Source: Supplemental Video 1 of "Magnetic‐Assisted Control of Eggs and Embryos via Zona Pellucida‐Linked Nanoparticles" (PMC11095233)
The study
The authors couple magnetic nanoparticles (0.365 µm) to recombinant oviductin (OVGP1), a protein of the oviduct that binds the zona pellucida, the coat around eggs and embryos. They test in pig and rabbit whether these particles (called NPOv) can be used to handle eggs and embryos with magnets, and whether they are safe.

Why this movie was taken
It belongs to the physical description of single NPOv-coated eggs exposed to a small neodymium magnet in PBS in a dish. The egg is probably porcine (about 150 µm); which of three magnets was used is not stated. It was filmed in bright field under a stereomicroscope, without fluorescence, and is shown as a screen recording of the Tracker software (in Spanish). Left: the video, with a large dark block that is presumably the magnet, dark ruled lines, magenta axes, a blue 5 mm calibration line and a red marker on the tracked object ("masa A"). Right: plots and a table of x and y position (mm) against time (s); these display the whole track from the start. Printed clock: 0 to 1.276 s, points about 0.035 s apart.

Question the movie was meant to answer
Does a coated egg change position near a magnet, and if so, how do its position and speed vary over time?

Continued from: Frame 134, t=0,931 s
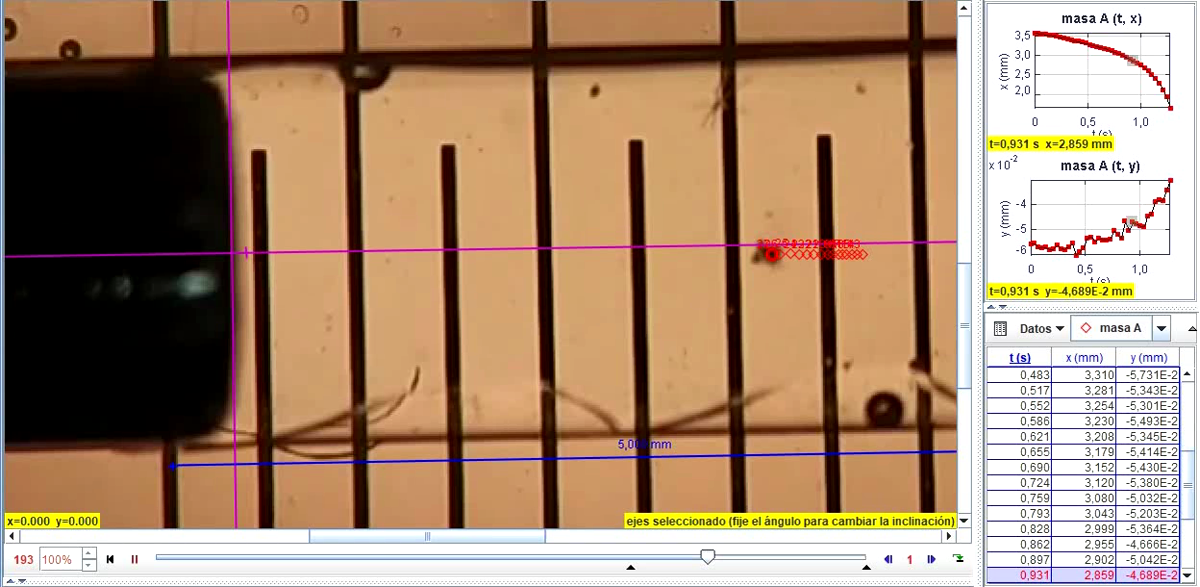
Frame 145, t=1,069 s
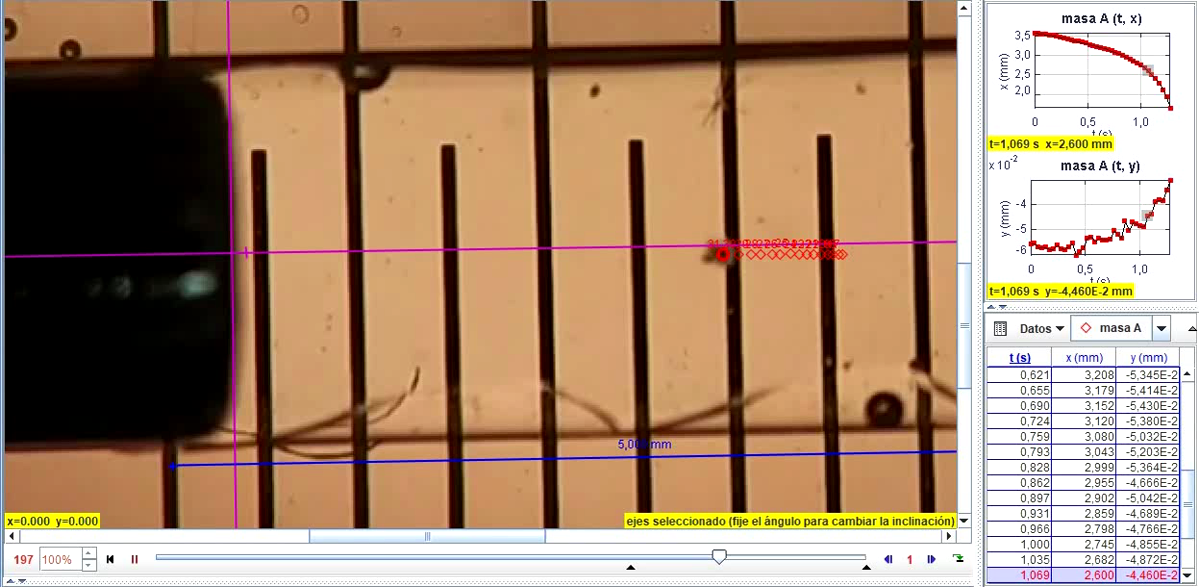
The egg is racing toward the magnet ever faster, most likely because the pull on its coated zona rises steeply as the gap closes. It covers 259 µm (2.859 to 2.600 mm), averaging 1.65 mm/s over the first two steps and 2.1 over the last two, or roughly 2.7 nN overall by the Stokes estimate. The final 82 µm step comes as the egg crosses a ruled line, so its 2.4 mm/s is less secure.

Even now drag should dominate inertia (Reynolds number about 0.3), so this is a growing force or falling drag, not built-up momentum. The clump emerges from the line still leading, though free rolling would have turned the egg nearly 200°, so gliding remains much the better reading.

The speck the egg has passed now follows it, moving about 45 µm toward the magnet and about 30 µm back toward the egg's path. Pushed aside ahead of the egg and drawn in behind it, the speck traces the loop that fluid makes around a body pulled through it, so the egg is probably dragging PBS along. The speck covers less than a fifth of the egg's distance toward the magnet, so no shared current at its depth is fast enough to carry the egg.

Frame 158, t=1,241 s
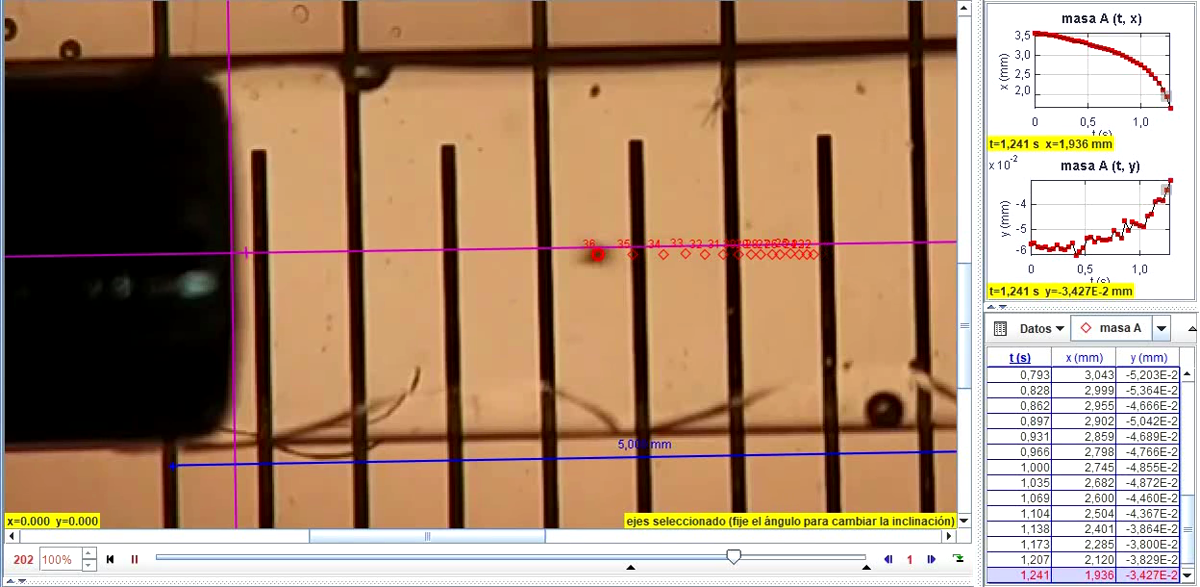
The egg's final rush toward the magnet has begun, most likely because it is now where the pull on its zona-bound particles rises fastest per unit time. It covers 664 µm (2.600 to 1.936 mm), in ever longer steps of 96, 103, 116, 165 and 184 µm. The last two, averaged across a ruled line, give 5.1 mm/s, more than ten times the starting speed and roughly 7 nN by the Stokes estimate. Reynolds number is nearing 0.8, so this slightly understates drag, but momentum still fades within milliseconds.

Since the last note, speed has risen as roughly the fourth power of approach, less steeply than the sixth power I found earlier. A small magnet alone could explain this, so changing floor drag or flow is needed less, except perhaps early on.

The clump leads over the first steps, then smears with the egg. Motion blur or a rise out of focus could do this, so orientation is no longer readable and rolling cannot be judged here.

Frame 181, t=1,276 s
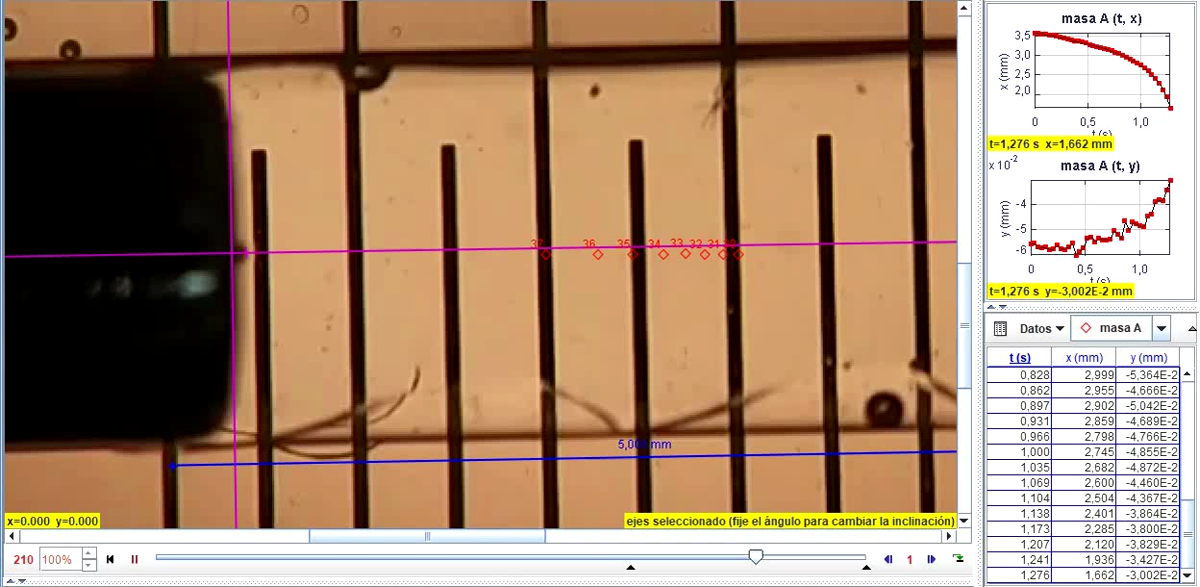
The egg has most likely reached the magnet and is now held there by the particles on its zona. Its last tracked step is 274 µm (1.936 to 1.662 mm), or 7.9 mm/s, roughly 11 nN by the Stokes estimate. One video step later it is a faint streak about half a millimetre long, centred about 1.2 mm from the magnet, so it moved at roughly 14 mm/s, near 20 nN. In the next step the streak is gone and a dark bump appears on the magnet face, in line with the track. If that bump is the egg, it crossed the last 1.1 mm in 0.035 s or less, at 30 mm/s or more. The earlier speed-distance trend predicts such a rush, so no new force is needed.

The clock readout stays at the last tracked point, but playback runs about 0.2 s longer. The bump does not rebound or detach, but it creeps about 17 µm sideways along the magnet face, so the egg is held yet may still be settling toward where the pull is strongest.

The free speck drawn along behind the egg slows almost to rest once the egg has gone, as expected if the egg's own wake moved it. Too little of the egg shows to judge whether its zona is flattened or where the clump lies. Without an uncoated egg, OVGP1's role as the anchor remains an inference.

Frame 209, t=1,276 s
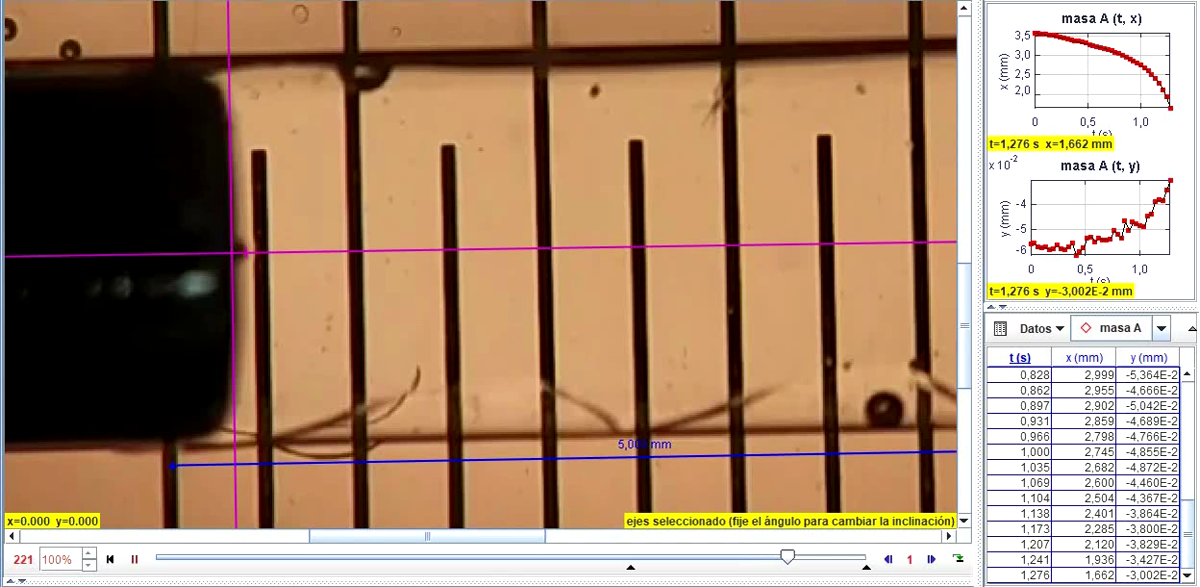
The egg most likely remains held against the magnet by its coat, after a little more settling. The bump on the magnet face creeps another 15 µm or so in the same direction along the face, making about 30 µm since landing, then stops about midway through this interval. The interval spans 11 video steps, about 0.38 s although the clock readout is frozen, making roughly 0.6 s since the last tracked point. The fading track markers are only the software's trail.

The creep shows that contact did not lock the egg in place at once. A sideways component of the magnetic pull, rolling or turning of the egg to bring its most heavily loaded side to the magnet, or flow along the face could each move it this far, a fifth of its diameter. The stop fits a balance of these with friction or adhesion.

Drag no longer reports the holding force, which presses the egg against a solid face. The lasting hold fits particles that stay anchored to the zona, but adhesion to the magnet could also contribute. No egg leaves the magnet, as might happen if the particles had been stripped off; a faint out-of-focus body crossing the old track has been in view since the start.

The bump protrudes only about 70 µm, roughly half an egg's diameter. The rest is probably hidden by the magnet's dark edge, but flattening cannot be excluded. Neither the egg's survival nor its release without the magnet is tested here.

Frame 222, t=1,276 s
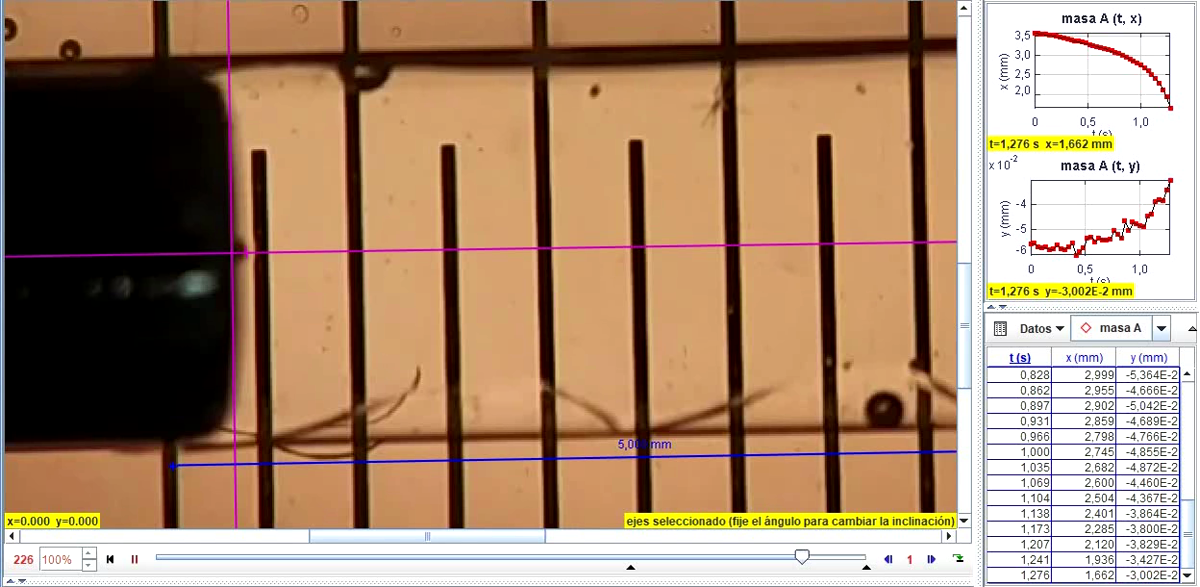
The egg most likely stays pinned to the magnet by its coat. The bump on the magnet face keeps the same position and outline over five more video steps, about 0.17 s, although the clock readout remains frozen. That makes roughly 0.8 s since the last tracked point. No egg leaves the magnet.

The bump sits close to the middle of the magnet's face, where its short sideways creep ended. Near a flat-ended block, the field gradient is usually strongest at the edges, so a coated egg could be pulled sideways after landing. That the egg now rests well away from both edges suggests that friction or adhesion between zona and magnet resists any such pull, or that the pull is weak here. The magnet's own magnetisation is unknown, so this is a guess. The hold has been watched for less than a second, so slow loss of particles from the zona would not show.

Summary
The system is a single egg, probably porcine, towed by its coat: OVGP1 presumably anchors magnetic particles on the zona pellucida, so a pull on them moves the whole cell. In PBS, drag should balance that pull almost at once, making speed a readout of net force. The egg drifts toward the magnet at about 0.4 mm/s at first (0 to 0.07 s), reaches about 0.8 mm/s by 0.72 s and about 2 mm/s by 1.07 s. Its last tracked step, ending at 1.276 s, averages 7.9 mm/s. By Stokes drag, the net pull rises from about 0.6 to 11 nN, most likely because the magnetic force steepens as the gap closes. The path is nearly straight, with a dark clump leading while it can be resolved. One video step later the egg is a streak about 1.2 mm from the magnet (roughly 14 mm/s), and in the next a bump appears on the magnet face. The bump creeps about 30 µm along the face, then stays to the end, about 0.8 s after the last tracked point, so the egg is probably held there.

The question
Yes, this egg changes position near the magnet. Its distance from the axis origin falls from 3.577 to 1.662 mm in 1.276 s, while y changes by only about 26 µm. Its speed rises about twentyfold, gently at first and steeply after about 1 s. The frames at 0, 0.035, 0.724 and 1.069 s show the approach, and the late frames at 1.276 s show the probable capture. The movie answers the descriptive question clearly up to the last tracked point; the final 1.6 mm is untracked and takes about two video steps. It answers the cause only partly. A free speck beside the path barely moves until the egg nears, swings aside and then follows, and nearly stops once the egg has gone, so the egg seems to drive the flow rather than ride it. Faint out-of-focus debris drifts across the path at 0.1 to 0.2 mm/s, but not mainly toward the magnet. No uncoated egg or magnet-free control is shown, and this is one egg.

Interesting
1. The clump keeps leading although free rolling would have turned the egg about twice by 1.07 s. The egg probably glides, perhaps steered by uneven particle loading on the zona. I am fairly confident of gliding, but not that the clump is magnetic. Labelling particles and rotating the magnet around the egg would test this.

2. Early speed rises unusually steeply, roughly as the sixth power of approach (0 to 0.76 s), then nearer the third to fourth (1.07 to 1.276 s). The egg may first shed floor drag or adhesion. Confidence is low, because the power depends on where distance is measured from. Side-view filming, with a mapped field, would show lift-off.

3. The egg seems to cross its last millimetre at 30 mm/s or more, implying a pull of tens of nN, and stays without visible rebound, yet creeps about a fifth of its diameter along the magnet before stopping. It may be turning its most heavily loaded side to the magnet or sliding along the field gradient. The creep itself is measurable; its cause is a guess. The bump protrudes only about half an egg diameter, so the zona may flatten, or the magnet edge may hide it. Faster side-view imaging, then zona integrity and development tests after release, would tell.

